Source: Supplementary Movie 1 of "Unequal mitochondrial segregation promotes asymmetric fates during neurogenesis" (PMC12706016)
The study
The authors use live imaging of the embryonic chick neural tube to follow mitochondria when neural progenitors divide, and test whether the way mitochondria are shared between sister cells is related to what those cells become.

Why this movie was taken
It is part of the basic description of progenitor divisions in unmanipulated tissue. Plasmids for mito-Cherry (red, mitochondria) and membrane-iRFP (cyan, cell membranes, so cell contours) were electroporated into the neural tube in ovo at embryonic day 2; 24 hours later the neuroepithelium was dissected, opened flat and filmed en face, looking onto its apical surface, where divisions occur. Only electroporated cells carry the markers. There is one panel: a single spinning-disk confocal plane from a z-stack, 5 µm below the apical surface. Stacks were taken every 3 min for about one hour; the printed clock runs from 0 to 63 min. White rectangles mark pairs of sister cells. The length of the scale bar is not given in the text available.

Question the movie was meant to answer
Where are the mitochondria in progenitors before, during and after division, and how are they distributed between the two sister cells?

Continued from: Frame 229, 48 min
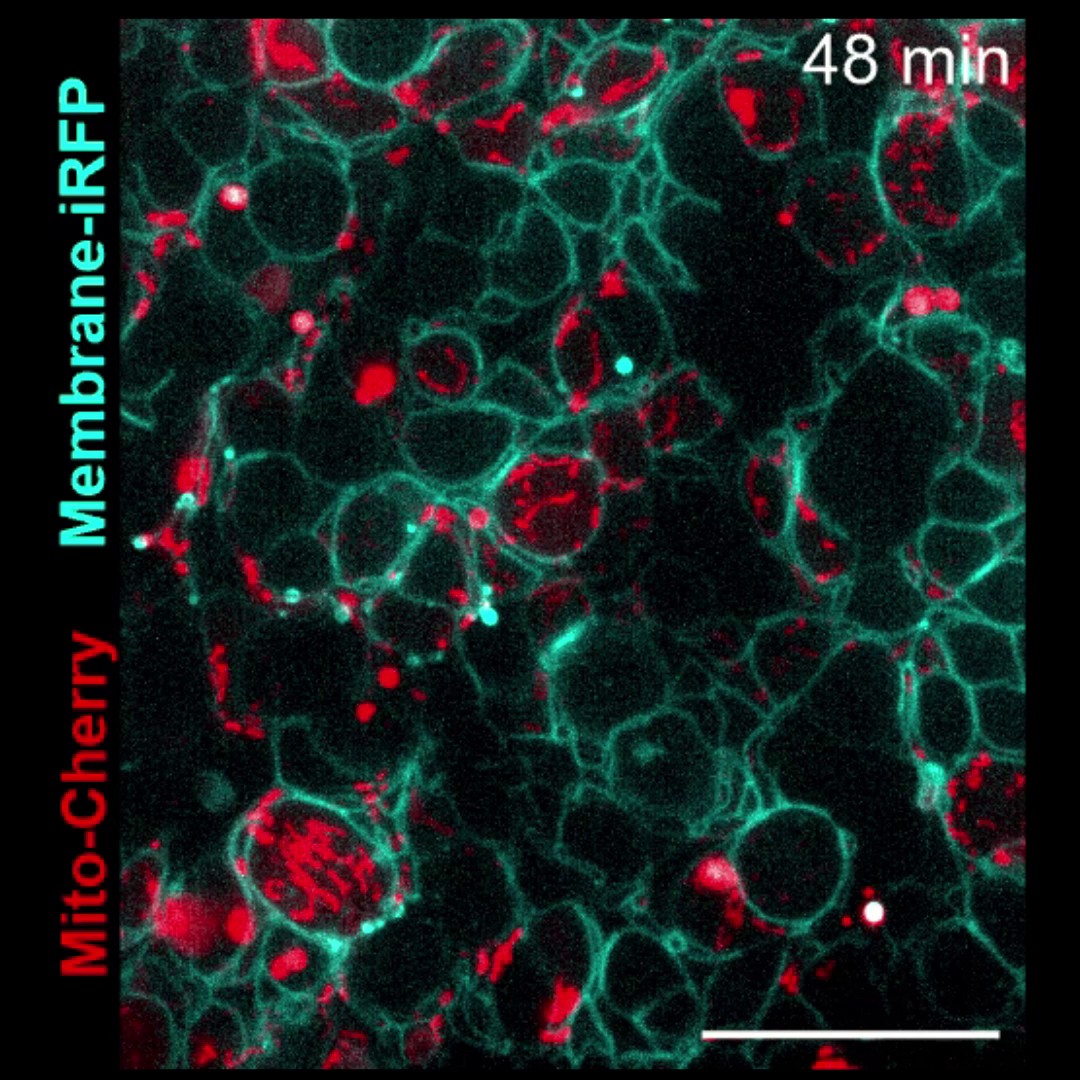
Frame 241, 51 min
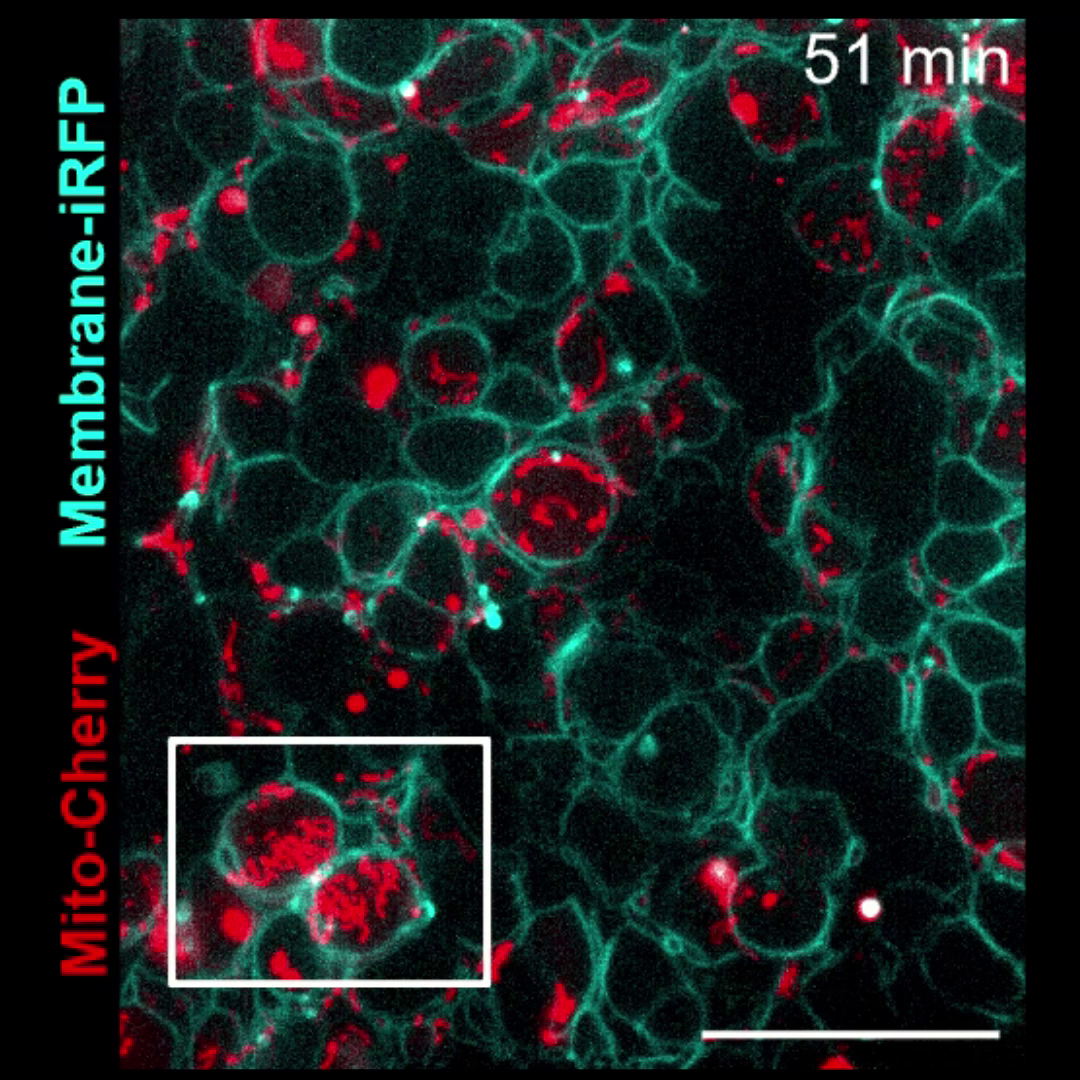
The lower-left progenitor completes cleavage within 3 minutes, passing mitochondria to both sisters. Membrane-iRFP now separates the boxed cells across the former long axis, confirming anaphase at 48 min. The furrow therefore cut across the mitochondrial threads that spanned the middle, which probably helps supply each side. In the upper sister, mito-Cherry is dense next to the new boundary, with a smaller patch at the far pole and a dim zone between them. The condensed chromosomes probably lie there: where progenitors of this tissue carry a histone marker, new sisters show that same order, mitochondria nearest the boundary and chromosomes beyond. The lower sister is filled more evenly with short, bent threads, yet both sections hold similar amounts of signal, so nothing here shows unequal shares.

At the lower right, a nearly unlabelled round cell is now notched into two lobes, in cytokinesis. The mid-field cell stays round, its mitochondria at the rim and in a central cluster. In the right-edge cell they line the rim around a cleared core, which fits mitosis before anaphase but equally an interphase cell with a nucleus in the middle. The compact-mass pair's two bodies have left the plane.

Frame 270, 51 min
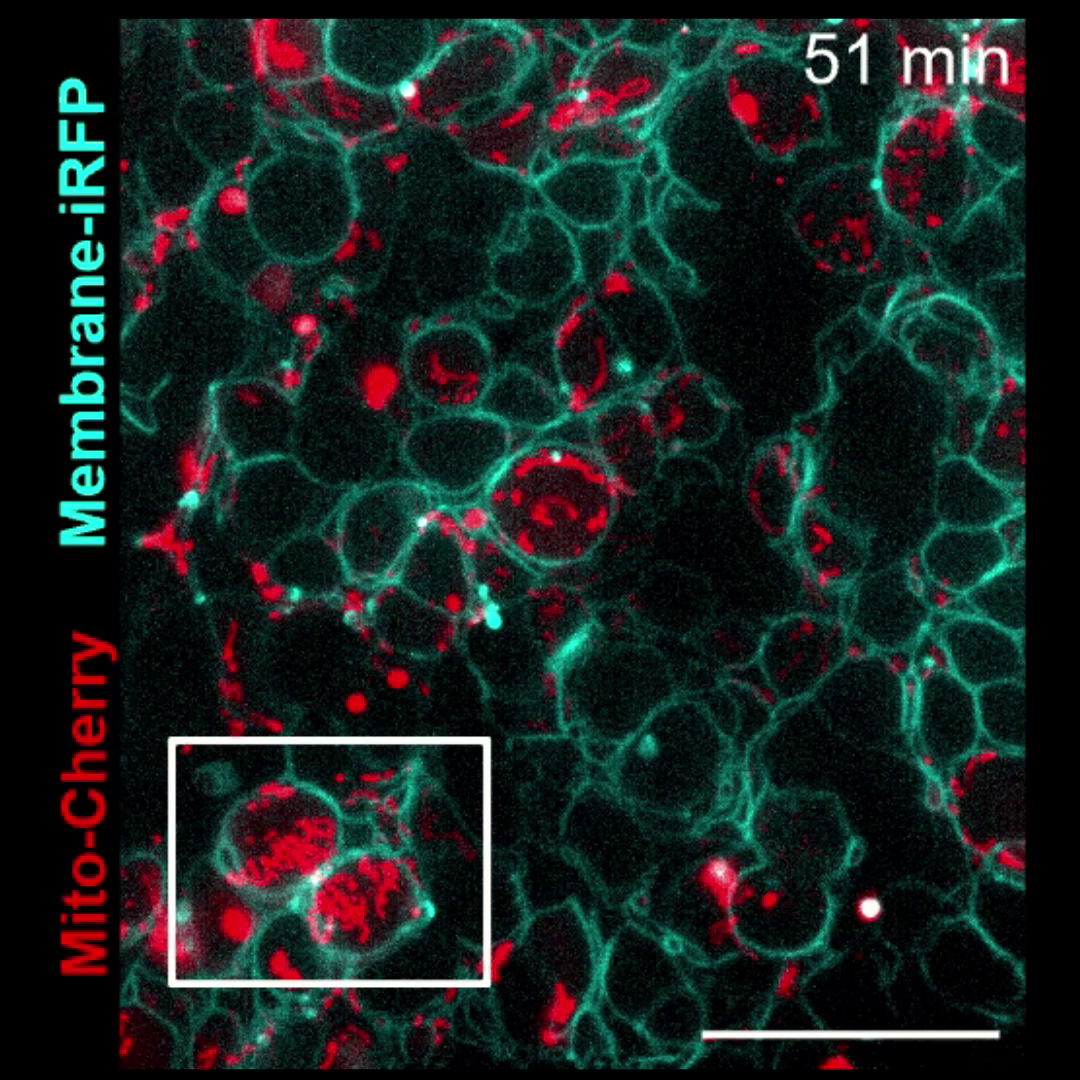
The tissue did not advance: the clock holds at 51 min and every contour and mitochondrial pattern is unchanged, so this stillness says nothing about mitochondrial movement after cleavage.

The held view does show neighbouring progenitors at different points in division. The round mid-field cell keeps mito-Cherry at its rim and in a central cluster, probably before anaphase, whereas both boxed sisters are packed with threads and short pieces, some right up to their shared boundary. That placement fits a furrow that has just cut through mitochondria lying across the cell's middle, leaving some on each side. The lower-right cell is notched on both flanks, but no membrane-iRFP crosses its neck, so its furrow has probably not closed in this plane. Its lower lobe holds a small compact mito-Cherry body; with so little reporter otherwise, that says little about how its mitochondria are shared.

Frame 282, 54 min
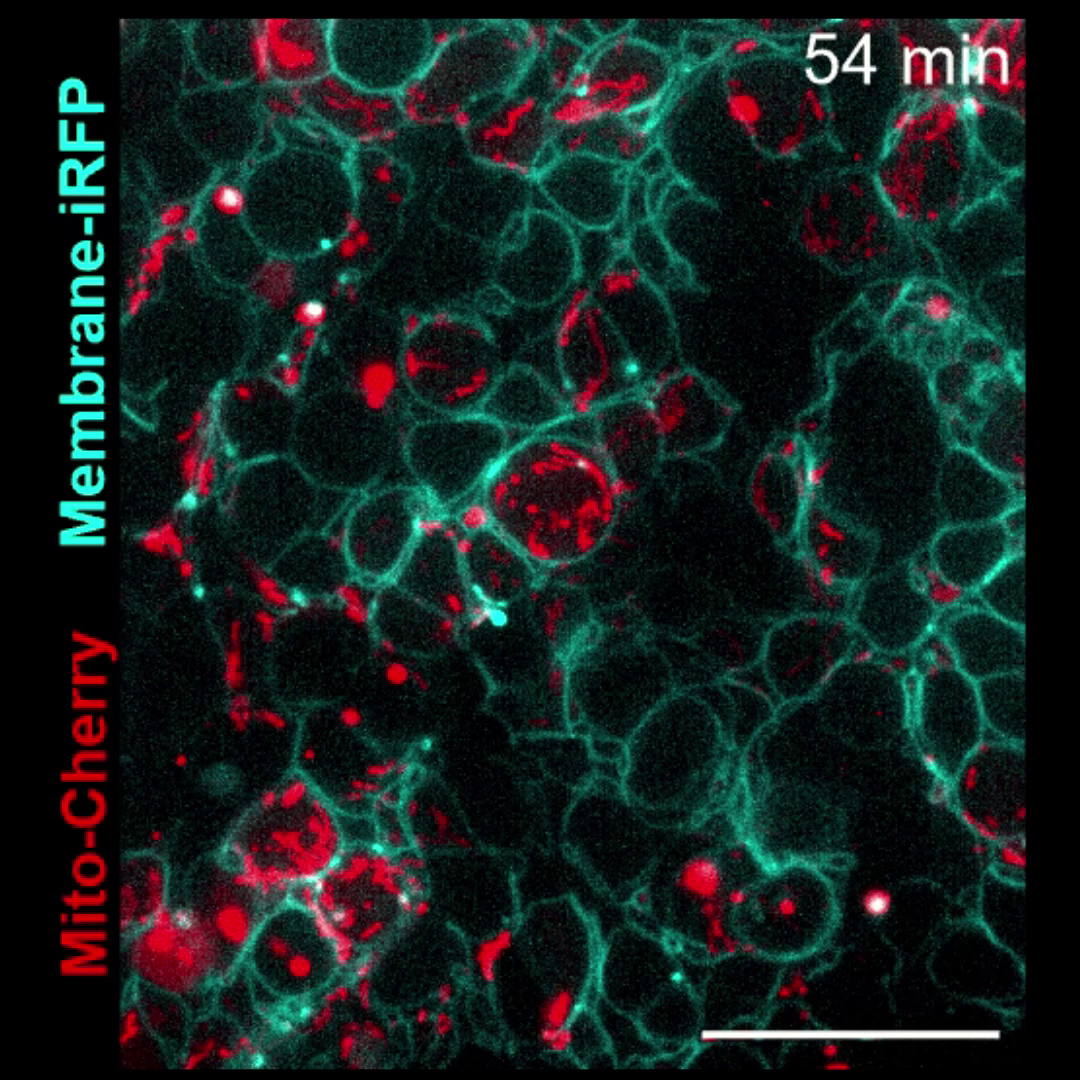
The newborn lower-left sisters begin to lose their mitotic form within 3 minutes of cleavage, and both keep plentiful mitochondria. The upper sister's membrane-iRFP contour changes from round to angular, probably as cortical tension falls and neighbours pull or press on it. Its mito-Cherry threads give way to coarser clumps with gaps. The lower sister's contour becomes irregular, and its mitochondria shift toward the edge around a dimmer centre, perhaps where a nucleus is re-forming, though a changed section height could look the same. The upper sister's dim zone is less distinct, so neither pattern shows unequal inheritance.

At the lower right, the notched cell's lower lobe is now a closed, round profile holding its compact body, while the upper is hazy with membrane-iRFP, probably grazed near its surface. The furrow has probably closed. The mid-field progenitor remains round and uncleaved, but its central mitochondrial cluster has given way to rim threads and scattered pieces, so mitochondria still rearrange before division, or the plane has shifted.

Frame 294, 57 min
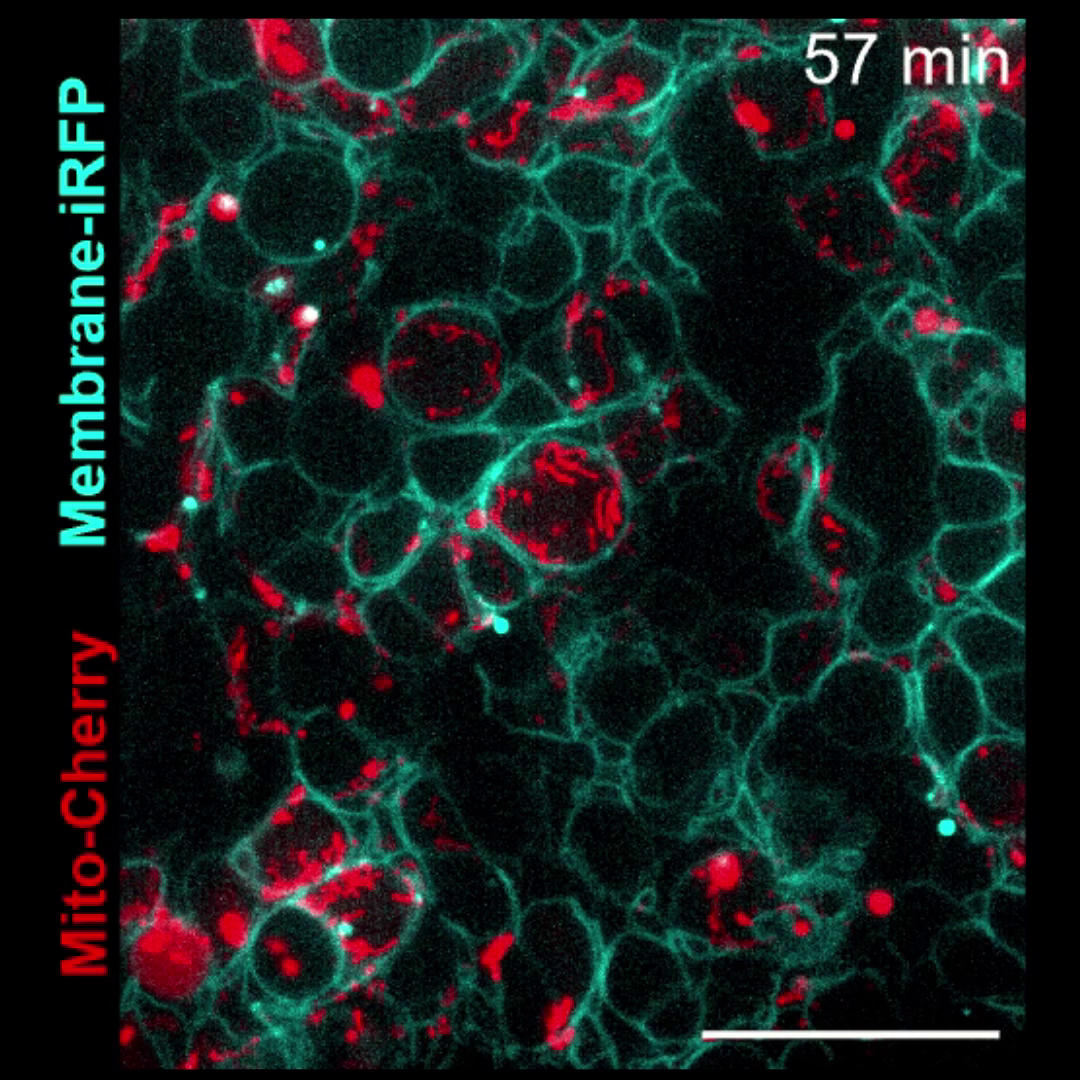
A new progenitor probably rounds up for mitosis just above and left of the mid-field cell. Its circular membrane-iRFP section widens by about a quarter within 3 minutes, and its few coarse mito-Cherry threads give way to finer ones mostly near the rim, although a cell body rising into the plane could add to this widening. The mid-field cell is still uncleaved about 15 minutes after it took on a round section, which has grown throughout, so the plane is probably nearing its widest level. Its scattered pieces now appear as long, bent threads, several lying side by side along one flank, so mitochondria need not be extensively fragmented before anaphase.

In the lower-left pair, the upper sister's section is smaller and its mitochondria line its edges around a dim centre, probably a re-forming nucleus. The lower sister is now a larger oval, and in both cells mitochondria are densest along the shared boundary. Their sections hold similar amounts of mito-Cherry again, as at 51 min, whereas at 54 min the upper held clearly more; this shows how poorly one plane measures inheritance. At the lower right, the closed lobe turns hazy in membrane-iRFP, probably grazed as it leaves the plane.

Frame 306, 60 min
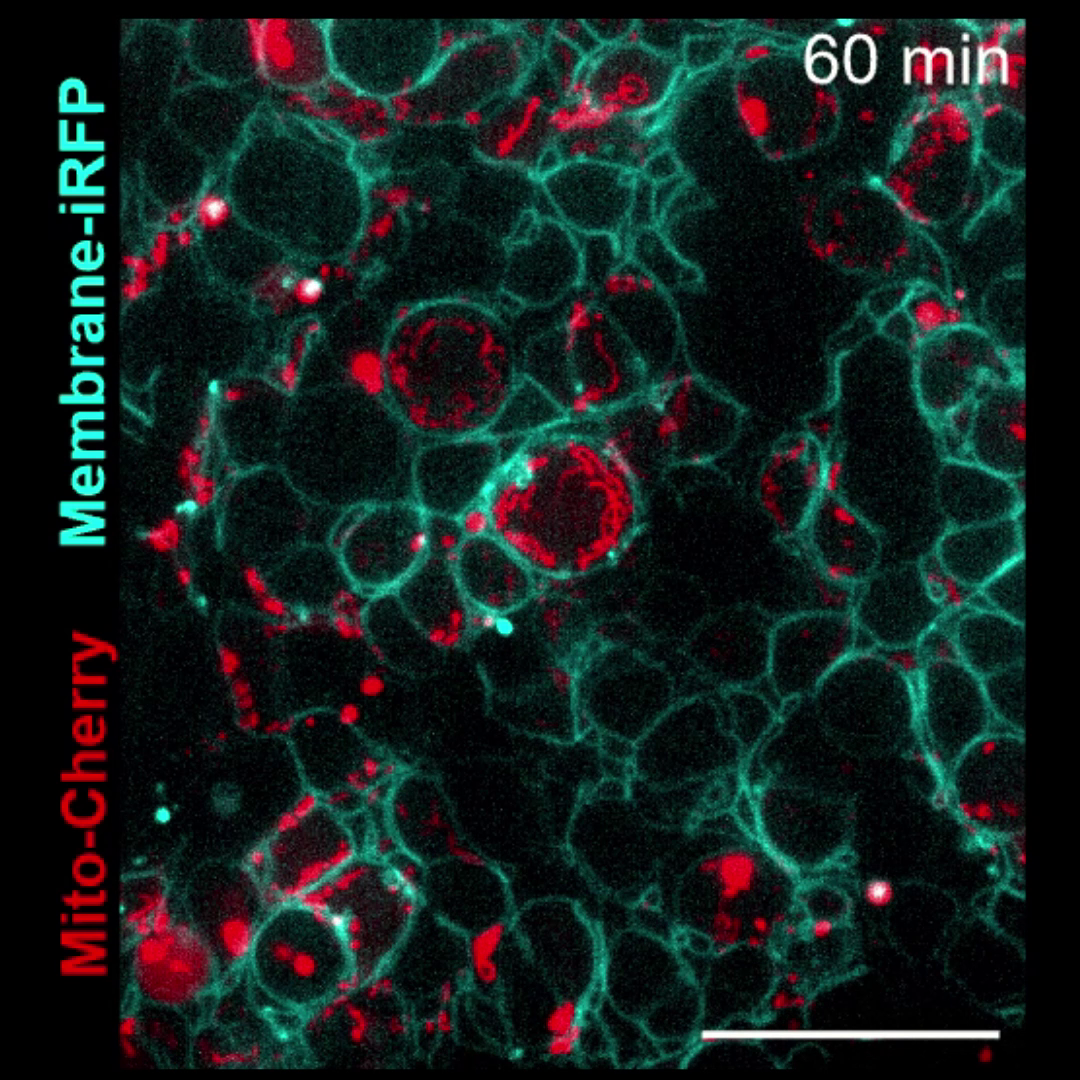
Two neighbouring mid-field progenitors now share the same probable pre-anaphase arrangement, with mitochondria displaced to the rim around a dim core. In the older round cell, the side-by-side threads of 57 min become a dense ring of long, bent mito-Cherry threads just inside the membrane, about three times as strong as the core, and there is no furrow. The cell newly rounded at 57 min stays circular and gains more rim fragments. A spindle and chromosomes probably occupy both cores, though neither is labelled. The older cell's section has widened steadily, so its core probably looks clear now because the plane crosses the middle of the cell; mitochondria that leave the rim and return are a less likely reading. Thread length differs between the two cells, so fragmentation does not track this layout.

In the lower-left pair, both sisters keep mitochondria along their edges, including their shared boundary, around dimmer centres. This fits nuclei re-forming about 9 minutes after cleavage. The lower sister does not look fuller, again arguing against judging inheritance here. At the upper left, a nearly unlabelled round cell becomes broader and more angular, with no furrow, so its stage is uncertain.

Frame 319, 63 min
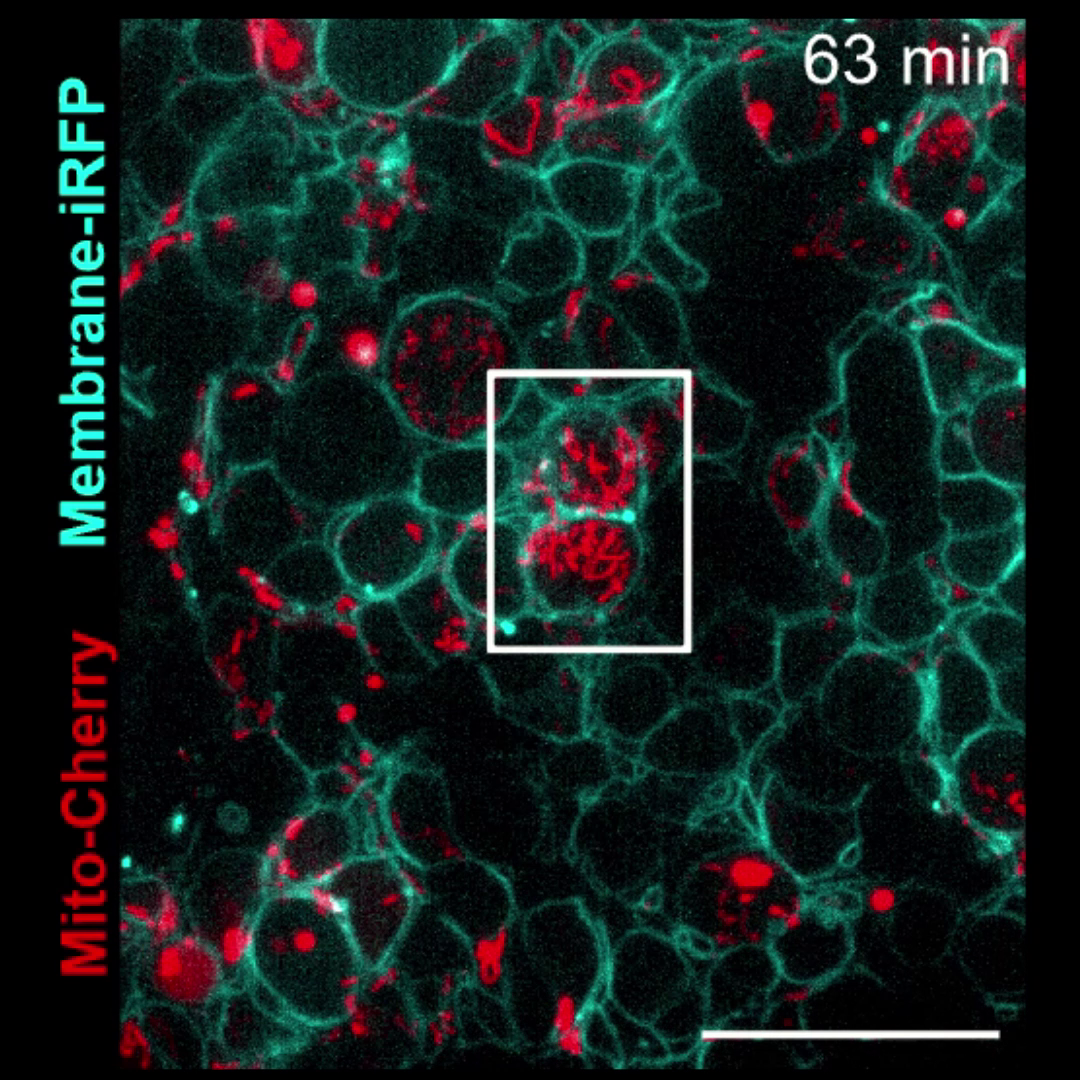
The mid-field progenitor divides, and both sisters receive abundant mitochondria. The peripheral ring collapses first: mito-Cherry threads sweep across the formerly clear core as the cell becomes oval, and a furrow cuts in on one flank, probably in late anaphase. Membrane-iRFP then forms a bright partition across the long axis, between the boxed sisters. The clock reads 63 min in both states, but the whole field changes between them as much as between other consecutive stacks, so the second is probably 3 minutes later.

The sequence of ring, filled section and split repeats what the top and weakly labelled mid-field cells did early in the movie, which makes it likely that mitochondria re-enter the space left as chromosomes separate, before cleavage. Many remain bent threads, so extensive fragmentation is not required for sharing. The lower sister's section is larger and holds about a third more mito-Cherry at similar mean density, which one plane cannot turn into unequal inheritance.

At the upper left, the broadened, nearly unlabelled cell is split by a bright membrane-iRFP partition in the first state, so its widening was probably anaphase. The neighbouring round cell stays uncleaved, its rim fragments now scattered across the section, possibly approaching anaphase. The older lower-left sisters show only sparse, peripheral mitochondria here, consistent with interphase or a changed section height.

